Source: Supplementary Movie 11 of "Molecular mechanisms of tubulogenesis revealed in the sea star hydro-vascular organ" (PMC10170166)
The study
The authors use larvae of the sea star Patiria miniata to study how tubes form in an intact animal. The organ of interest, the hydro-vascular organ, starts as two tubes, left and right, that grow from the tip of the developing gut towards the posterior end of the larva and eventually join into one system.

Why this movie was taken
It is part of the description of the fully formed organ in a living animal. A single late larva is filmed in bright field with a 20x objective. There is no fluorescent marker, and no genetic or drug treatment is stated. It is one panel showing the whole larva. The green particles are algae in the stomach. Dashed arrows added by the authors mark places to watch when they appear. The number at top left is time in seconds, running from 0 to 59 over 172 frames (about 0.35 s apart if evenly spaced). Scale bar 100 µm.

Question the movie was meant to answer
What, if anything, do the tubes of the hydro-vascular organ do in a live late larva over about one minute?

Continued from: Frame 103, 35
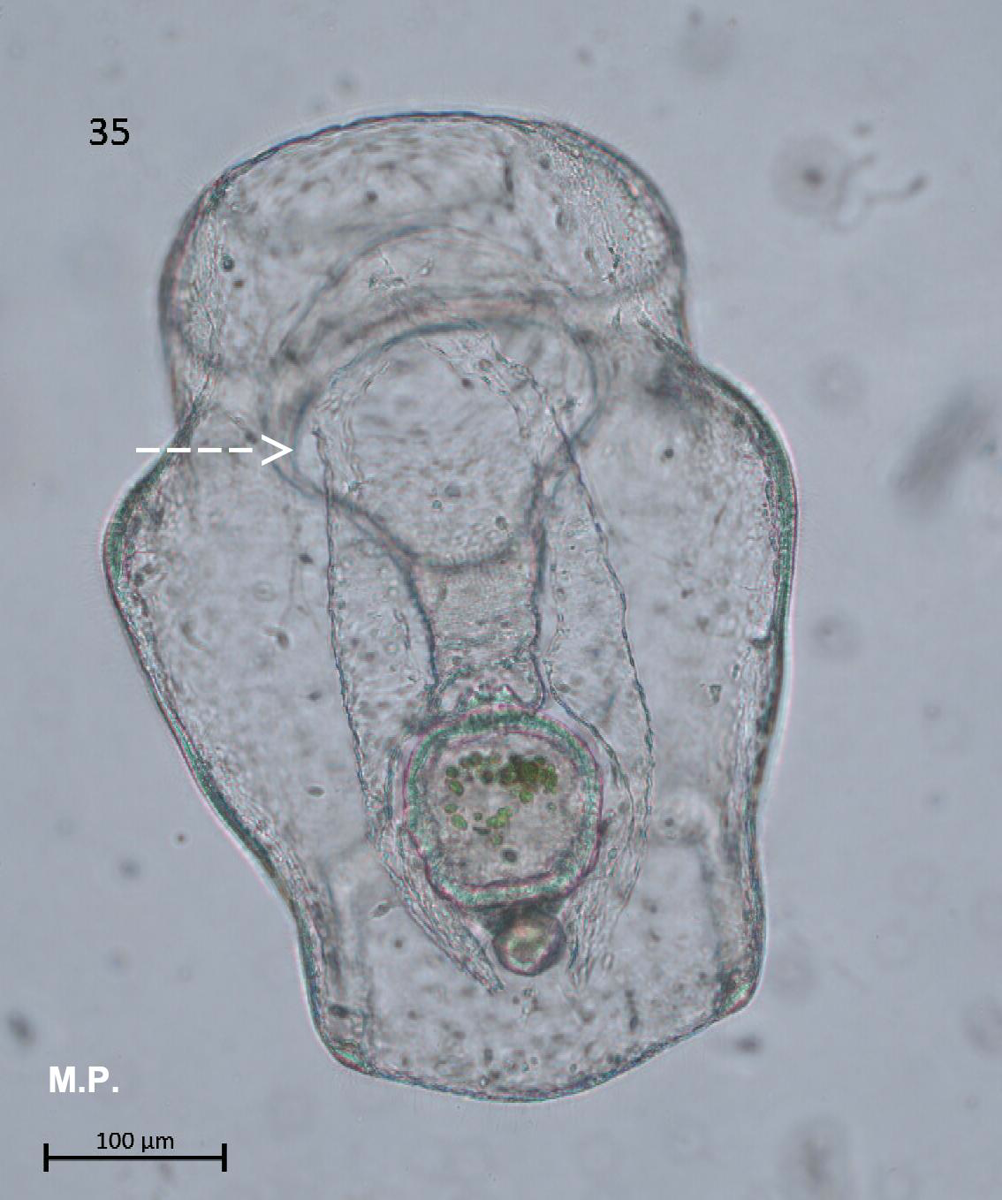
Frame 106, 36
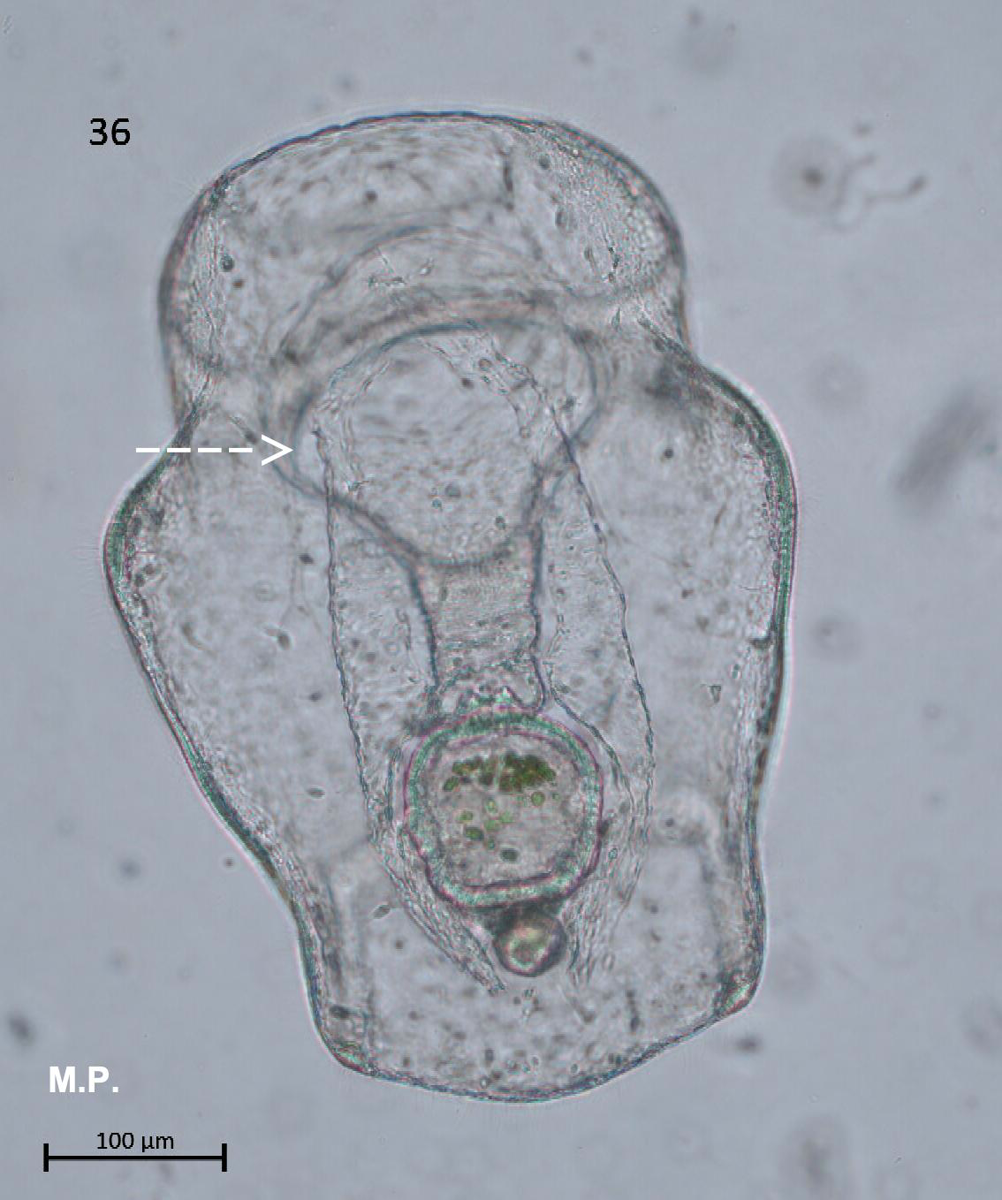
The marked tube completes a slow relaxation, and the next swallow begins in the last frame. For most of this second the arch, mouth rims, body front and tube walls stay within about a micrometre, the tube lumens remain open, and no new lengthwise twitch appears. The marked mouth corner shows no local narrowing.

In the final third of a second the oesophagus wall stirs: the tube narrows by 2-3 µm at its upper end, its wall slips slightly towards the stomach, and the outer walls of both tubes move inward together by about half a micrometre. Equal movement on the two sides fits the first tightening of the gut's ring muscle, with the tubes following, rather than a twitch of one tube.

In the stomach, algae on the oesophageal side pack into a more continuous band, while a small clump nearer the centre loosens into separate cells, some of which move roughly 5-10 µm towards the intestine. Focus is steady here and the stomach wall stays round, so uneven flow, probably driven by cilia, explains this better than a squeeze.

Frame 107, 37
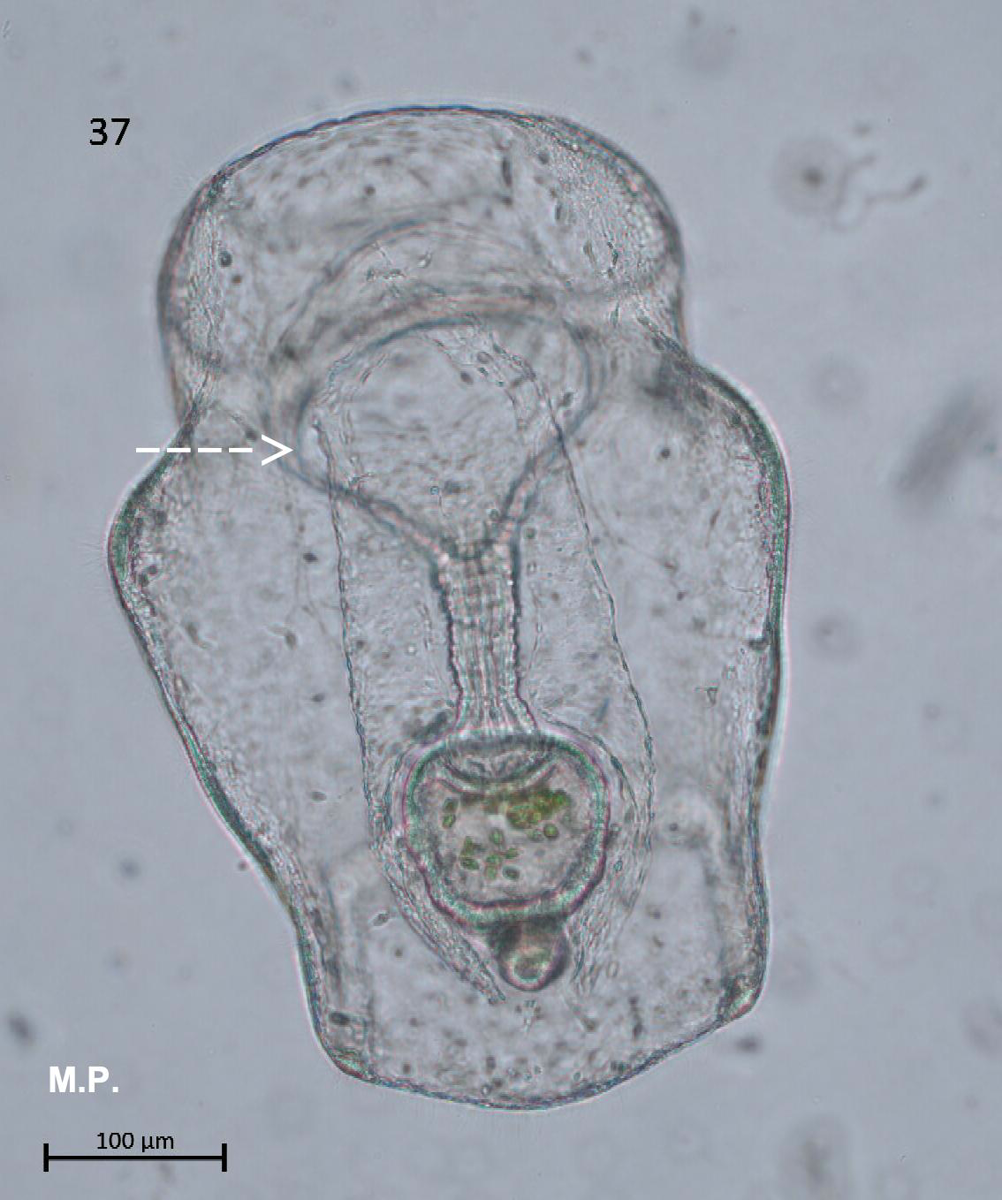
The larva swallows again, about 15 seconds after the last swallow, so this gut contraction recurs. Within about a third of a second the oesophagus narrows from nearly 60 to about 35-40 µm along most of its length. Its lining gathers into lengthwise folds and its entrance tightens from a U to a V, again fitting circular muscle shortening. At the stomach entrance the ruffled chamber is pushed in as a curved lip, displacing the algal band beneath it. The stomach moves about 9 µm rearward with the intestine and widens slightly, so this is mechanical pushing rather than ciliary stirring alone; no distinct bolus is visible.

The whole body lengthens by about 8 µm, the front moving forward and the posterior end rearward, and narrows by 5-6 µm, as in the first swallow. Thus the forward shift of the front is part of the swallow.

The outer tube walls draw inward by about 6 µm on each side beside the oesophagus, less lower down. The oesophagus retreats further, 9-11 µm, so the space on each side widens slightly, as expected if the gut pulls the tubes. The marked mouth corner shows no local squeeze.

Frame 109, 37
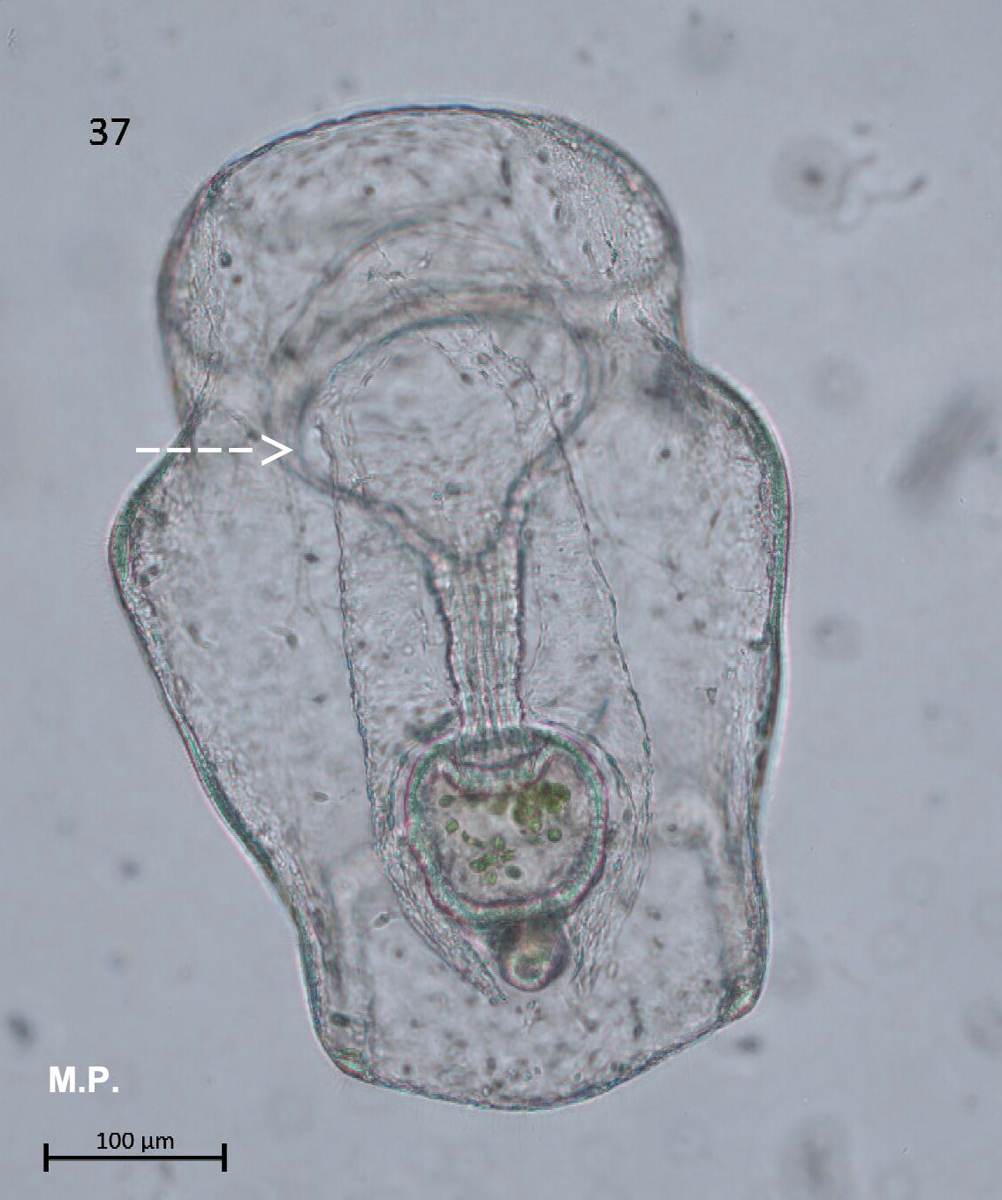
The second swallow moves down the oesophagus in under a second, tight end last, repeating the order of the first and strengthening the case for a travelling ring-muscle wave. The upper oesophagus reopens from about 41 to 50 µm while the middle stays near 38 µm. The base, which had still flared where it meets the stomach, now narrows from roughly 50 to 36 µm. The lengthwise folds of the lining now run right down to the stomach.

As the squeeze arrives there, the broad lip inside the stomach draws into a narrower, puckered fold with sharp corners, again suggesting a valve closing behind the swallow. The anterior stomach wall recoils forward by about 5 µm, and the algae are only slightly rearranged beneath the fold; no distinct bolus enters.

The outer tube walls move no more than about 2 µm and show no constriction. The marked mouth corner also stays open, so the active muscle visible here belongs to the gut.

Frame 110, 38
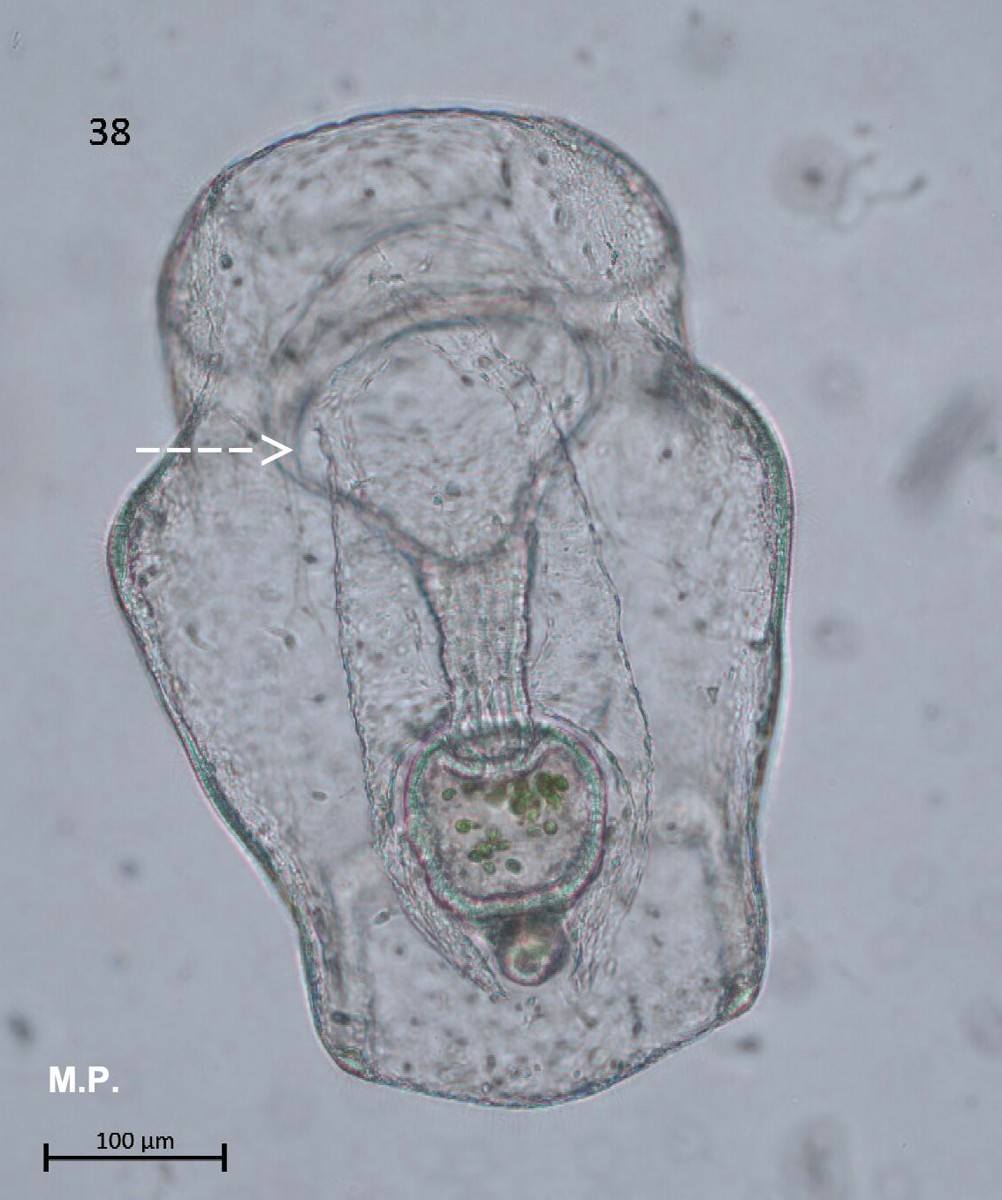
The second swallow is now releasing from its mouth end, which repeats the first and makes a travelling ring-muscle wave the best reading. Within about half a second to a second the upper oesophagus reopens from about 50 to 60 µm, its entrance rounds from a V to a U, and the lengthwise folds there fade as the epithelium is stretched out again. Nearer the stomach the tube has widened by only a few micrometres, to about 40-43 µm, and the folds persist, so muscle there is probably still partly contracted.

The stomach's anterior wall and inward lip recoil forward by roughly 5-8 µm, the posterior stomach and intestine by only 2-3 µm, as expected when a push is unloading. The lip still closes off the entrance, and the algae keep nearly the same arrangement, so no bolus visibly enters.

The tubes' outer walls stay within 1-2 µm and smooth. The larva has thus widened its gut without any tube contraction, and the marked mouth corner shows no local squeeze.

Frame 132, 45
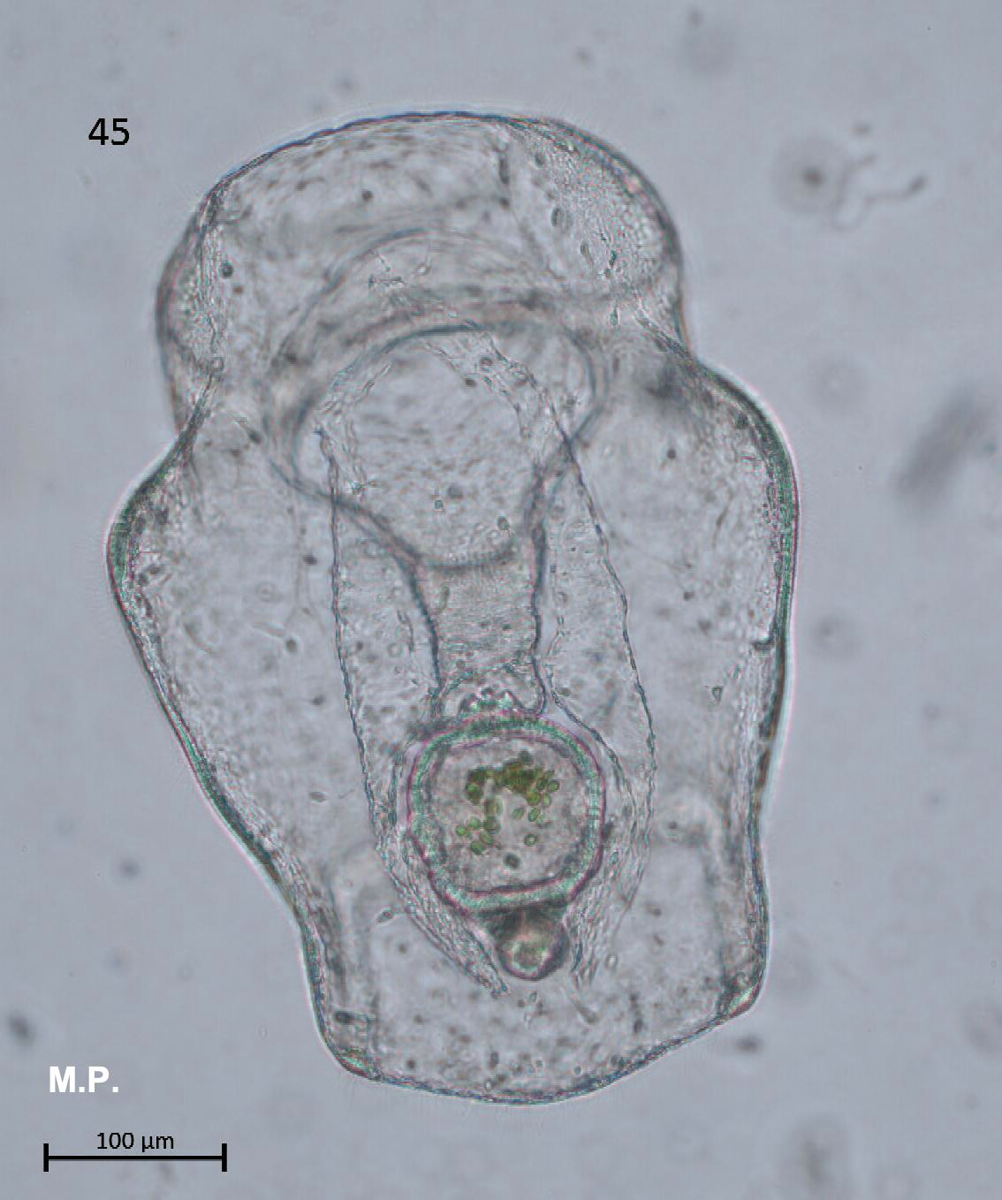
The larva completes its second swallow within about a second, then the gut muscle rests while the stomach goes on mixing. By 39 seconds the lower oesophagus has reopened from about 45 to nearly 60 µm and its lengthwise folds have gone. Fine bands now cross it instead, probably ring-muscle fibres around a stretched lining. The inward lip withdraws into the ruffled chamber above a smooth stomach wall, while the posterior stomach and intestine recoil forward by 3-5 µm. This sequence matches the end of the first swallow, so the entrance seems to close and reset each time.

For the next six seconds mainly the algae move. Their dense clump loosens and spreads into a hooked band inside a still, round stomach, which again favours ciliary stirring.

The tubes stay open: their outer walls spread only 1-3 µm as the oesophagus widens, without a constriction. The body front sits about 2 µm further back, too little to call a new pull.

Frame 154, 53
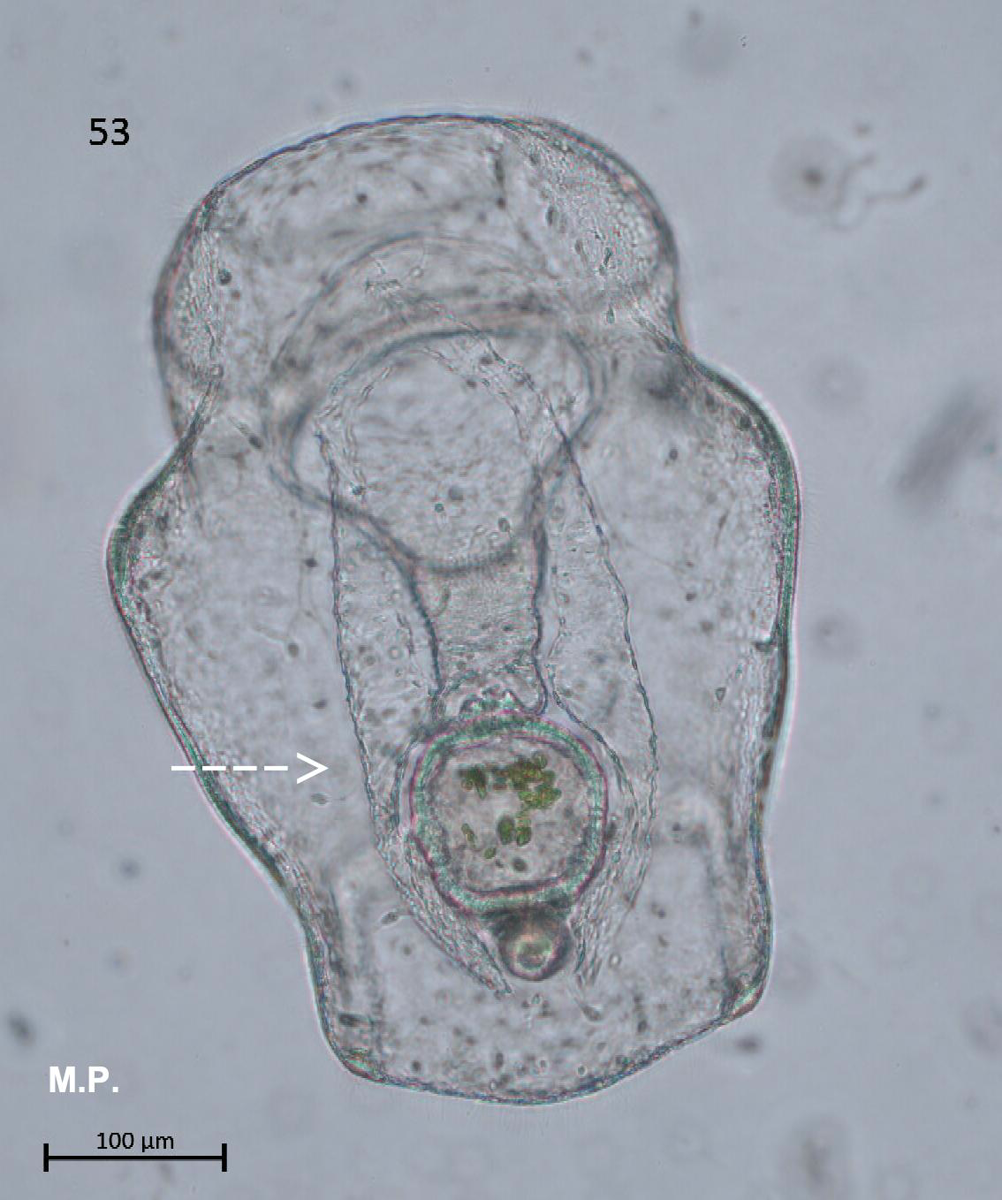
The marked tube twitches after about nine quiet seconds, with the gut at rest. At about 48.3 seconds its wall beside the oesophagus slides some 2 µm rearward while its wall beside the stomach slides 3-4 µm toward the head and bows out by about 2 µm. The tube shortens by 5-6 µm, about 5%, in roughly 1.4 seconds, then returns most of this over the next three to four seconds. The arrow appears beside this wall just as the slide begins. The opposite tube, the intestine and the tube's own tip move less than half a micrometre and the stomach wall by less than one, so displacement cannot explain it. Lengthwise muscle in this wall is the simplest cause, and the lumen stays open because the wall slides along itself rather than pinching.

No swallow appears: the oesophagus keeps its width and cross-bands. About 16 seconds have passed since the second swallow began, so the earlier 15-second gap does not look like a strict rhythm. The front of the body drifts back only 1-2 µm.

The algae pass from a hook to a row, then a compact oesophageal band with a separate central clump, as expected from ciliary stirring.

